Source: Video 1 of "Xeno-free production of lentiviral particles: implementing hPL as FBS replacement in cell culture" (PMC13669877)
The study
The authors wean HEK 293T cells (human embryonic kidney cells expressing SV40 large T antigen) stepwise from fetal bovine serum (FBS) to human platelet lysate (hPL), then examine their growth and their use for making lentiviral particles.

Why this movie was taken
It is one of three time-lapses comparing medium supplements (5% hPL alone; 5% hPL + 2.5% FBS; 10% FBS). Matched by file number and the supplement list, this one should be 5% hPL with no FBS; no condition is printed in the frames shown. Cells were seeded at equal numbers in 6-well plates (100,000 per well) and kept at 37 °C and 5% CO2. Single panel, high-contrast brightfield, ×4 objective, grey scale, no fluorescent marker. One of five imaged positions in a well. The supplement states one image every 30 min for 130 h in total; the file has only about 113 distinct frames, so the exact time per frame is unsure. No clock is seen in the frames shown. Printed scale bar 100 µm.

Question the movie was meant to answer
How do cell coverage, shape and arrangement change over several days in this medium?

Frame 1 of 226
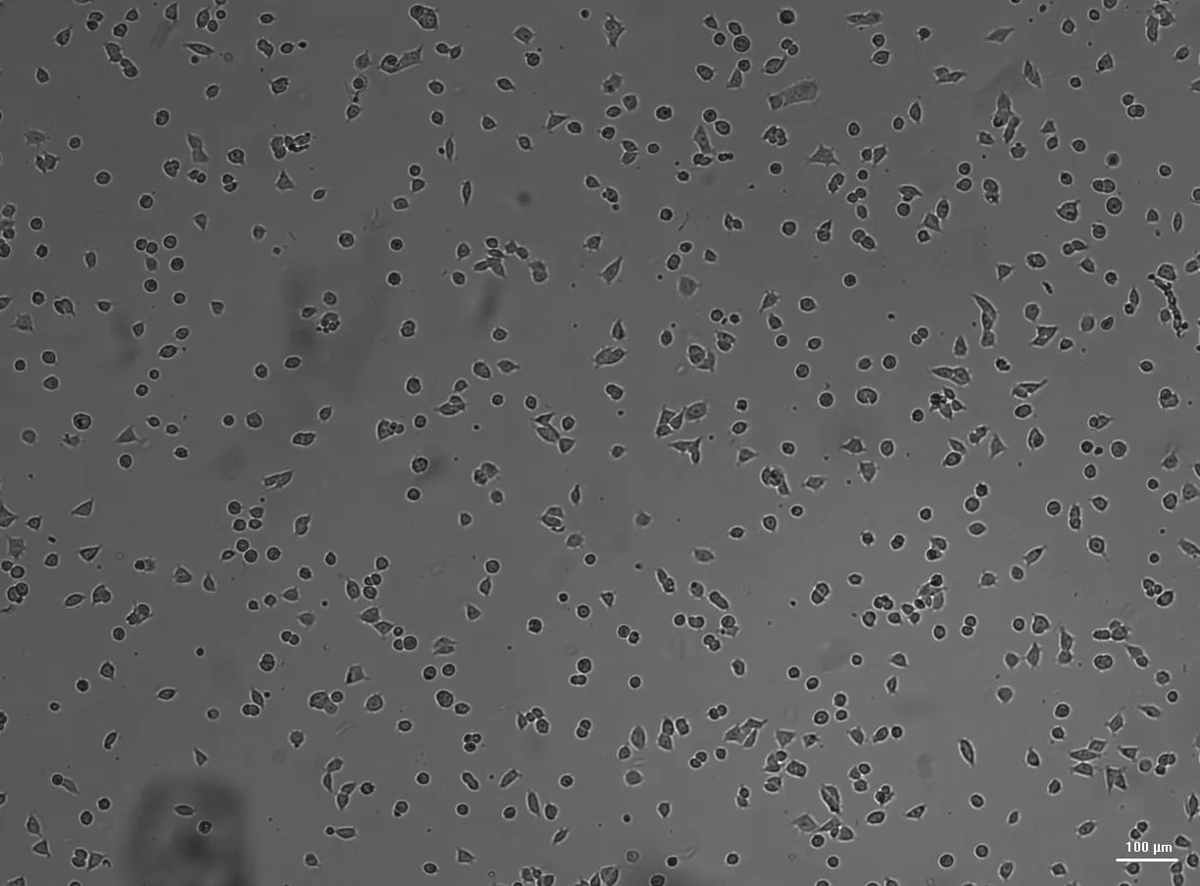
HEK 293T cells are adherent epithelial-like cells that survive and divide best when anchored. After seeding, integrins bind adhesive proteins adsorbed from the medium, such as fibronectin and vitronectin; actin-driven protrusions then flatten the cell, and growth-factor signalling together with adhesion carries it into the cycle. Large T antigen disables p53 and Rb, so proliferation is loosely restrained, but the cells still rely on the supplement for adhesion proteins, lipids and mitogens. Platelet lysate supplies platelet-derived factors such as PDGF, EGF and TGF-β in a different balance from serum, along with fibrinogen unless it has been depleted. The experiment asks whether that mix, apparently without any FBS here, supports attachment, spreading and expansion over days.

At present the population is in early, unsynchronised attachment. Many cells are still round with a sharp refractile edge, too many to be explained by mitosis alone, while others have already become spindle-shaped, triangular or multi-pointed as they grip the plastic. Cells sit mostly alone or in pairs and small clusters, with wide bare substrate between them, so contact is limited. Pairs could be recent daughters or cells that settled together; a single frame cannot separate these, nor show which round cells remain viable.

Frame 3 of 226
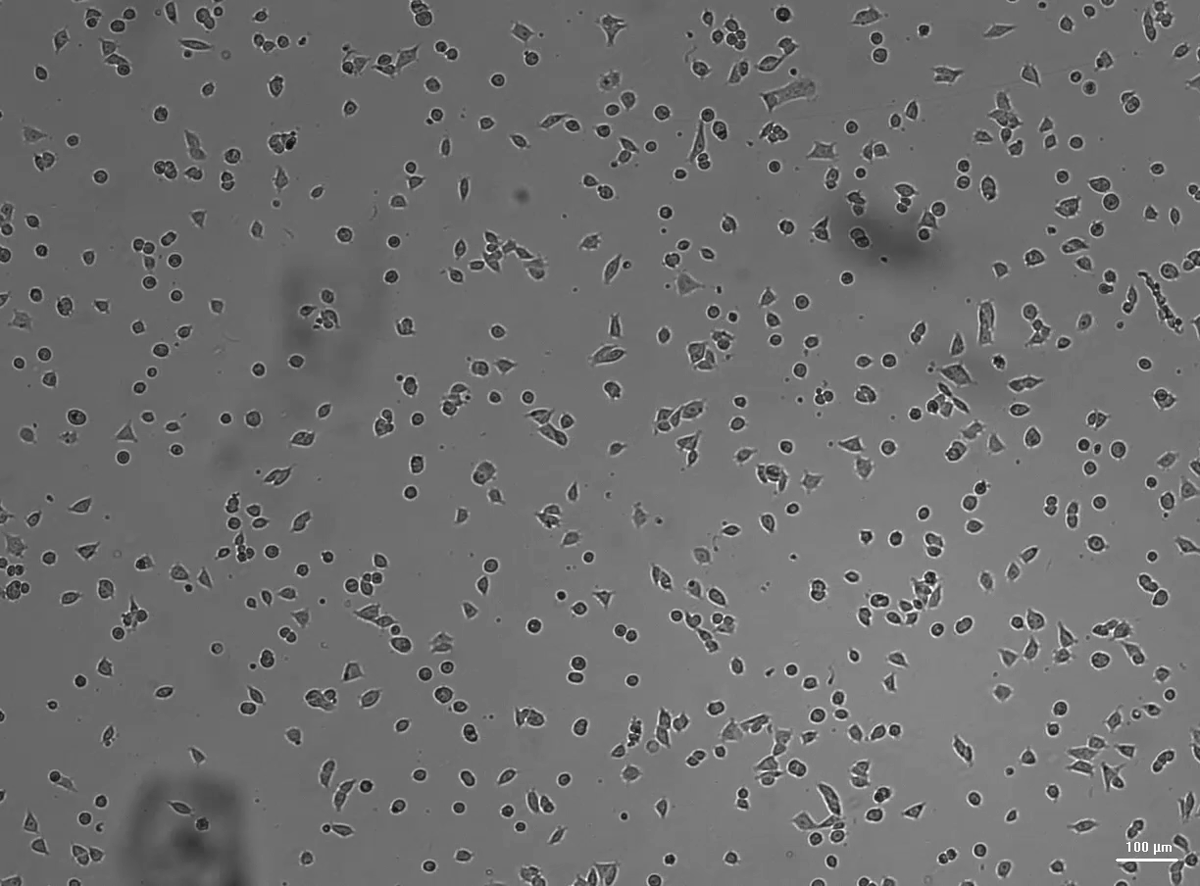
The HEK 293T cells are still building adhesion, and over this short interval they mostly change shape while holding their positions. Several already attached cells flatten further: a slender cell becomes a broad polygon, a faint rounded one draws out a pointed edge, and a compact clump opens into angular cells pressed side by side. Actin polymerisation pushing the membrane outward while new integrin contacts hold it probably drives this.

Spreading is uneven, since many round, refractile cells keep both their place and their shape. They may be attached but slow to spread, or damaged by passaging; staying put shows at least that they are not drifting freely.

One isolated round cell is now a tight doublet of two smaller round cells, which fits a completed division, so at least some cells may already be cycling in this medium. Coverage has barely changed, and it is too early to judge expansion.

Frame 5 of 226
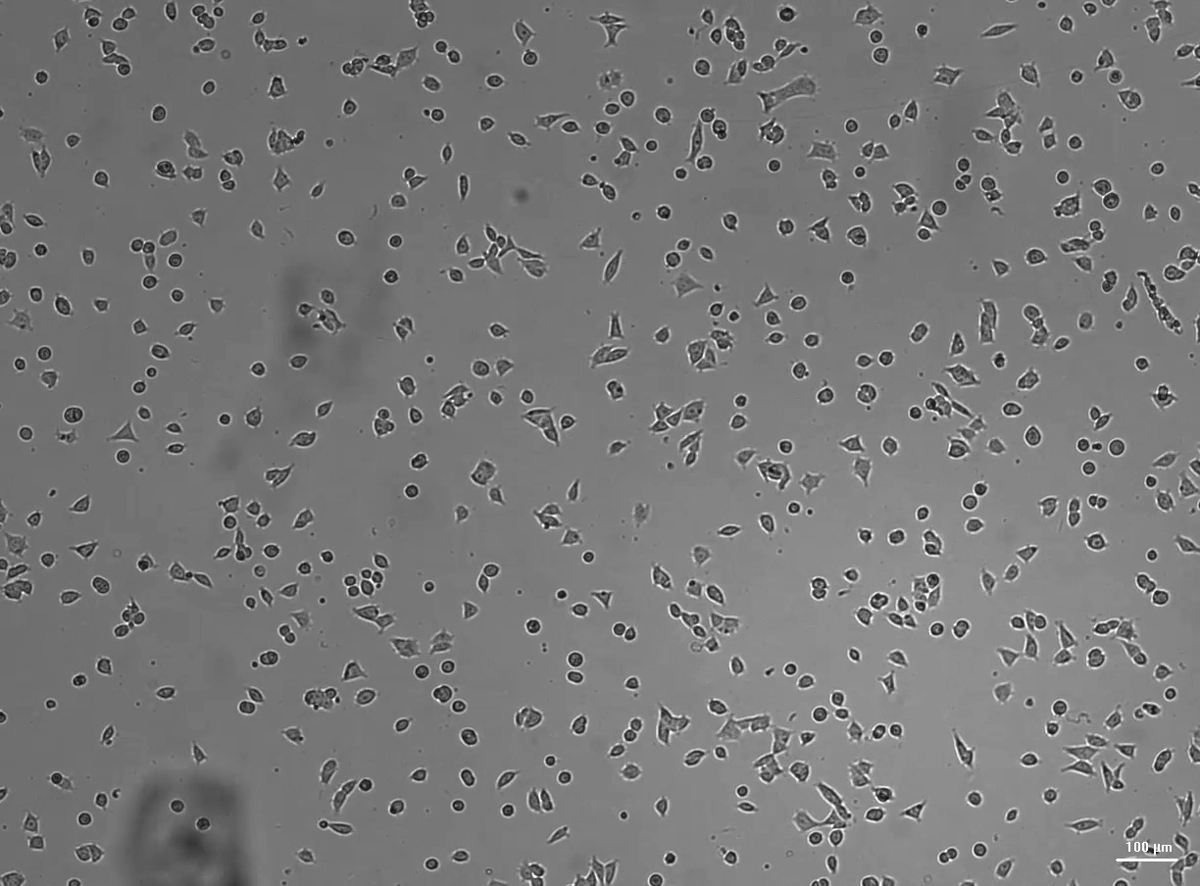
The HEK 293T cells are moving from simple attachment to polarising and pulling on the substrate and on each other. A compact cell sharpens into a triangle, a star-shaped cell extends longer arms, and a broad cell narrows at its middle while its two ends stay spread. Probably, actin protrusion anchors the tips while myosin contraction draws in the edges between them.

Some touching cells also tighten their contacts. One overlapping pair and one trio of small round bodies now each share a nearly single rounded outline. Cadherin-based compaction is a plausible cause, though one cell settling over another, or engulfing debris, could look similar. Since doublets can close up like this, the earlier doublet is weaker evidence for division than I suggested.

Many round cells still have not spread, so attachment remains staggered. Coverage has hardly changed, and this interval gives no clear sign of net growth.

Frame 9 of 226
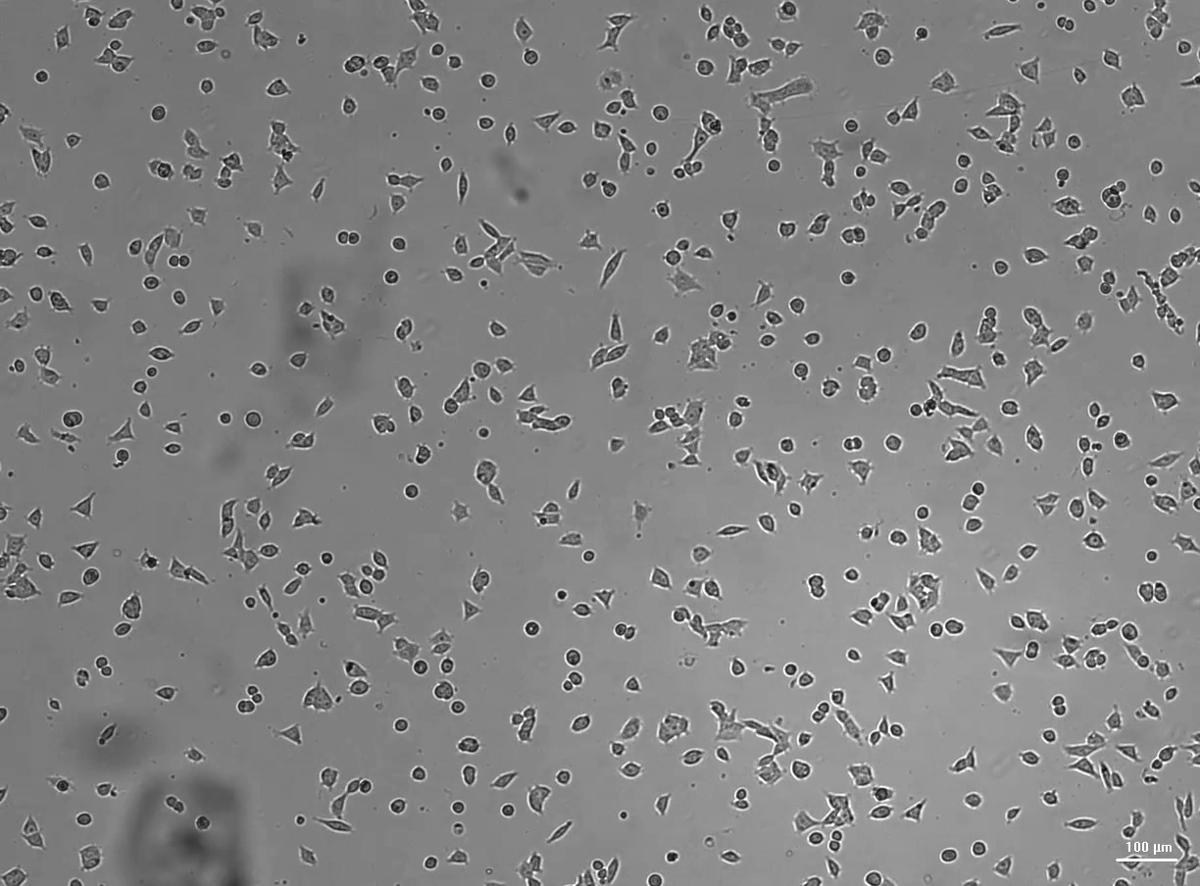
Some HEK 293T cells are now dividing in this medium. Next to the bare area at the lower left, an angular, spread cell retracts and rounds up in place, then becomes a touching pair of small round cells; a spindle cell beside a round neighbour follows the same sequence. This is what mitosis looks like in adherent cells: adhesions loosen, cortical actomyosin rounds the cell to make room for the spindle, and cytokinesis splits it. Another polygonal cell has just rounded into a large, smooth sphere, probably entering mitosis, though rounding alone could also be detachment or stress. This restores division as a good reading of the early doublet, which I had weakened.

Meanwhile, small groups tighten and spread as units. A row of round cells becomes one triangular cluster with pointed corners, probably through cell-cell adhesion combined with traction at its edges.

Many round cells remain unspread and bare substrate still dominates, so these divisions have not yet produced obvious expansion.

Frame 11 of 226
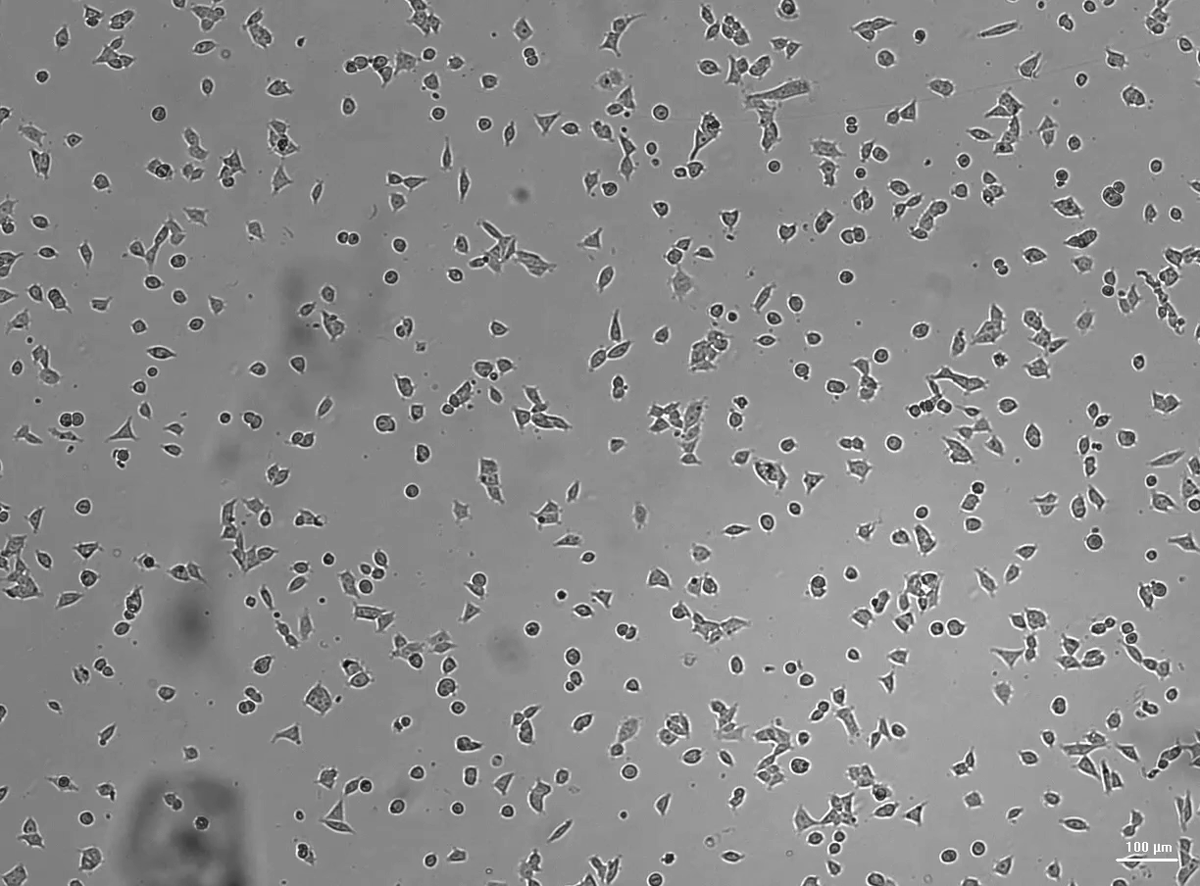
The HEK 293T cells keep dividing while groups reorganise their contacts. Left of centre, a large smooth sphere becomes a touching pair of smaller round cells in the same place, as expected when a cell rounded for mitosis completes cytokinesis. Some other round cells also become doublets, but without a visible rounding step that evidence is weaker.

Cell groups change in both directions. A compact, rounded clump opens into a short column of angular cells joined to its neighbour, so tight rounding can be reversible and need not mean fusion or engulfment. Elsewhere a knobbly doublet closes into one round outline. The balance between cell-cell adhesion, cortical tension and grip on the substrate probably decides which form wins.

One lower-left round cell now sits beside a dark, irregular body; blebbing or death is possible, as is an uneven division. Many other cells remain round, and wide bare gaps persist, so any gain in coverage is still small.

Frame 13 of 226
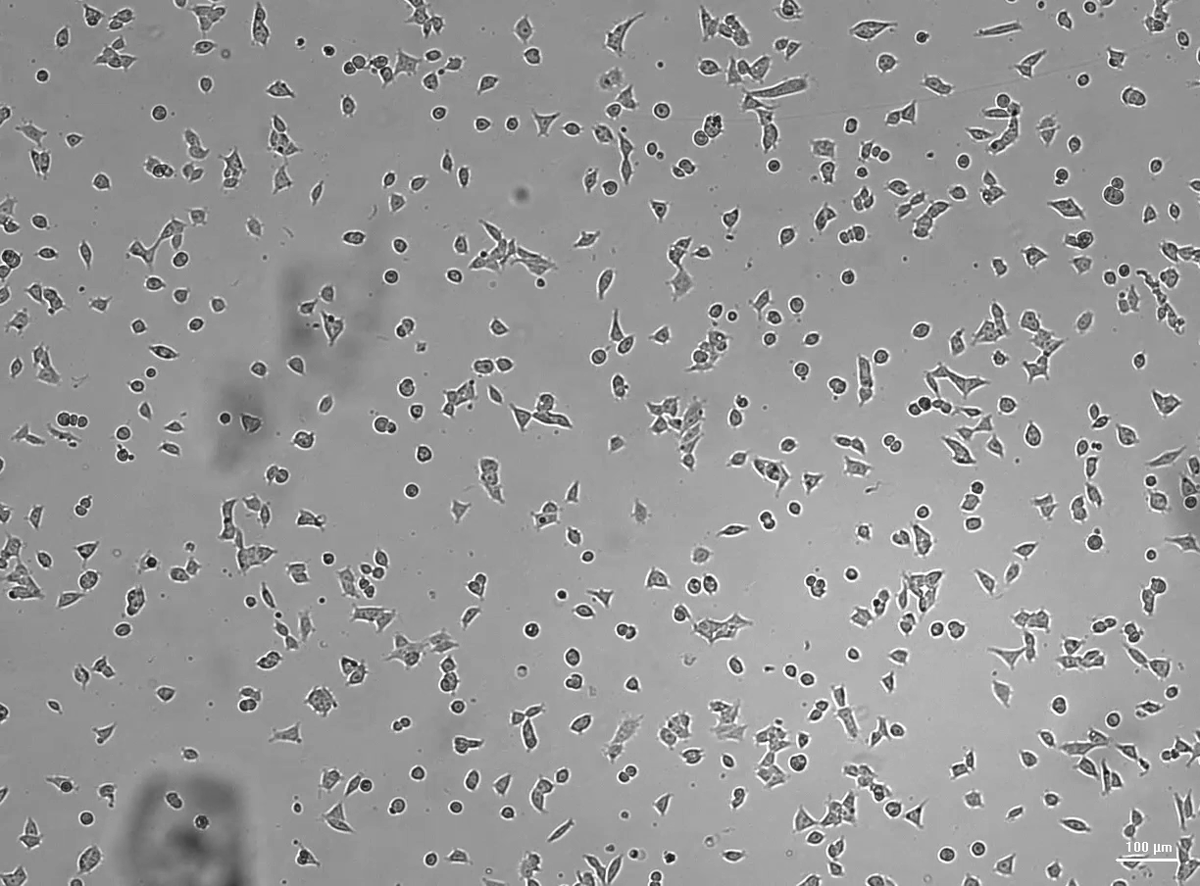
More HEK 293T cells enter and complete division, so this medium is supporting ongoing cycling. In the left-centre group, a lone smooth round cell and another beside a spread neighbour each become a tight pair of smaller cells in place, and one touching pair becomes a row of three. Nearby, a spread triangular cell retracts into a sphere, probably entering mitosis, as an angular cell further along also seems to do; the outcome is not yet visible.

Contacts remain plastic. One doublet flattens into a single triangular outline, another closes into a near-round body, and two separate spindle cells now lie side by side. An elongated group spreads into pointed corners, probably because edge traction outweighs cortical rounding there.

Two cells that each had a dark, irregular body beside them now separate. In the lower part of the field, a cell that had rounded up becomes a pair of similar round cells, so its dark partner was most likely a blebbing daughter late in division. Near the lower-left edge, the other cell stays single and still carries its fragments, which had lain apart from it earlier; attached debris is the likeliest reading there. Bare substrate still dominates, since new daughters are small and have not yet spread.

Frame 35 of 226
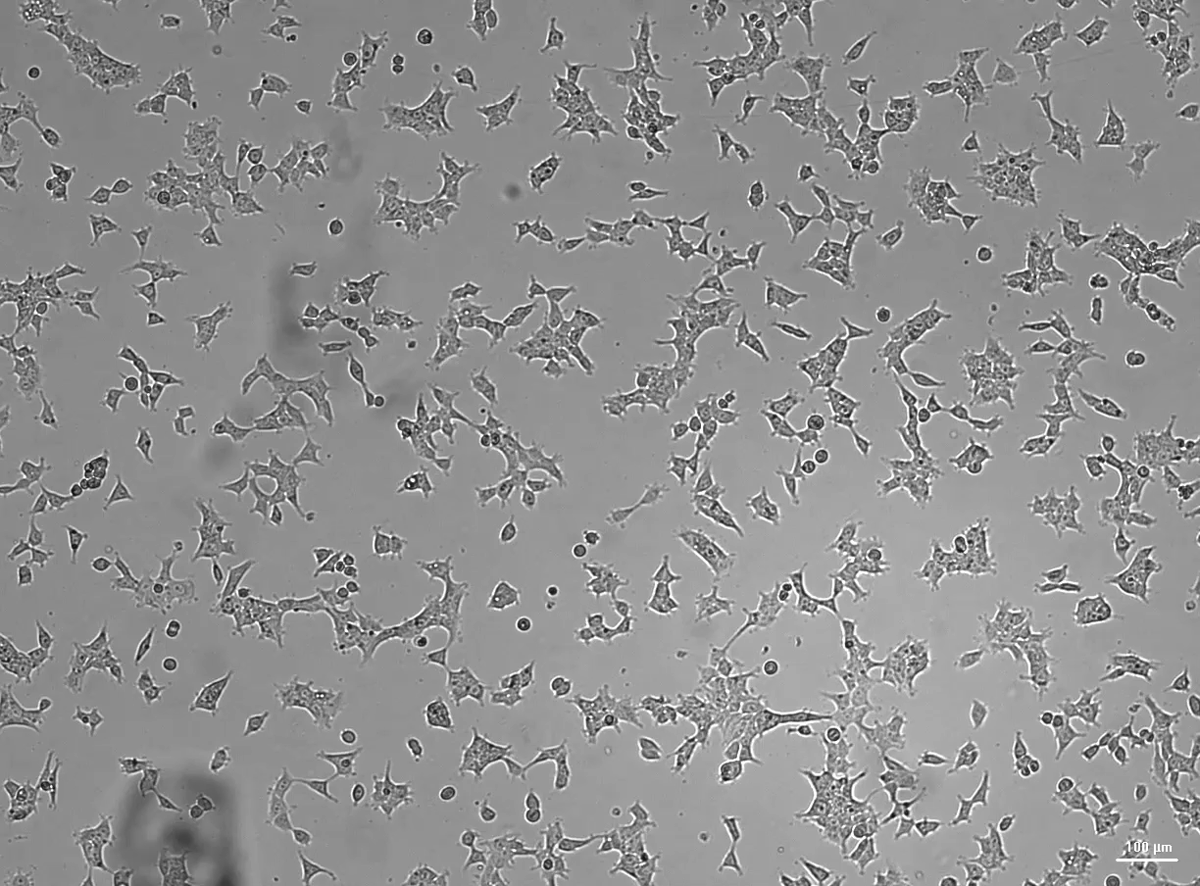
The HEK 293T population has shifted from mostly single cells to joined islands. Angular cells now form spiky sheets, chains and branching bridges, with concave edges strung between anchored corners, as expected when cadherin contacts hold neighbours together while actomyosin pulls against integrin anchorage at the tips. Daughters remaining beside each other, plus collisions and merging, probably built these islands.

The pace was uneven. For most of the interval cells stayed largely scattered, with gradual spreading, small clusters tightening or loosening, and some round cells becoming doublets. The large islands then appear abruptly in a single step near the end. Marks fixed in the view stay almost in place across it while individual cells cannot be followed, so this is the same field after unrecorded time, not a growth burst; much of the island assembly went unseen.

Far fewer isolated round cells remain. Many probably spread or joined groups, though loss of unattached cells could contribute. The few smooth spheres may be mitotic. Coverage is clearly higher, but bare substrate still separates the islands.

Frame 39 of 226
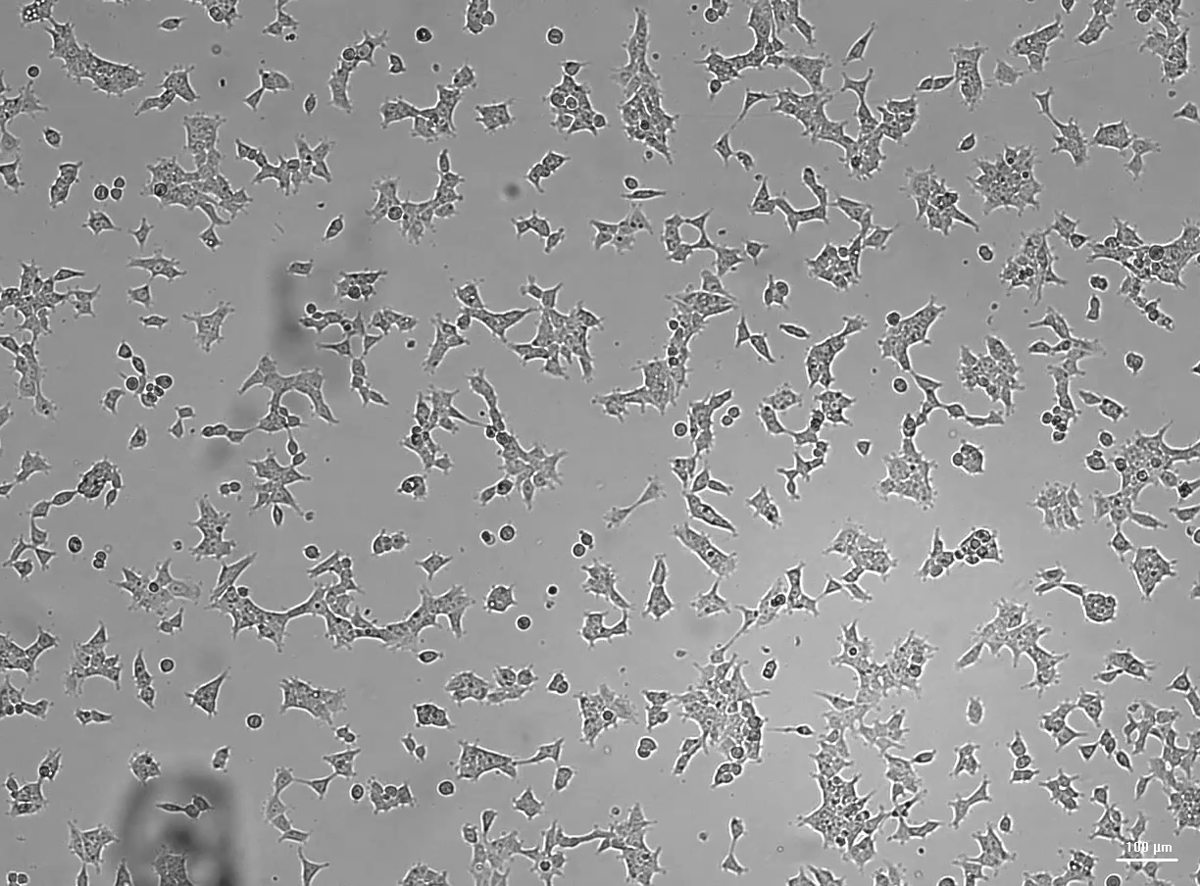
The HEK 293T islands are being remodelled as cells pull on, break and remake their connections. A long, tapering bridge between two lower-right islands has already parted early in the interval, stranding a small cell with a thin tail; a chain in the upper centre also separates. Actomyosin tension probably overcame those narrow contacts. Conversely, near the right edge, a compact sheet joins a neighbouring branching column, enlarging one island.

Cell packing changes too. One spread island first narrows, then late in the interval much of it becomes a tight cluster of rounded cells, still linked to angular neighbours. Stronger cortical tension or cell-cell adhesion relative to substrate grip could explain this, as could partial detachment.

Division probably continues: an isolated lower-right sphere becomes a doublet in place. Coverage changes little, so remodelling outweighs visible expansion here. Most islands remain traceable across these frames, which supports treating the earlier abrupt jump as a recording discontinuity.

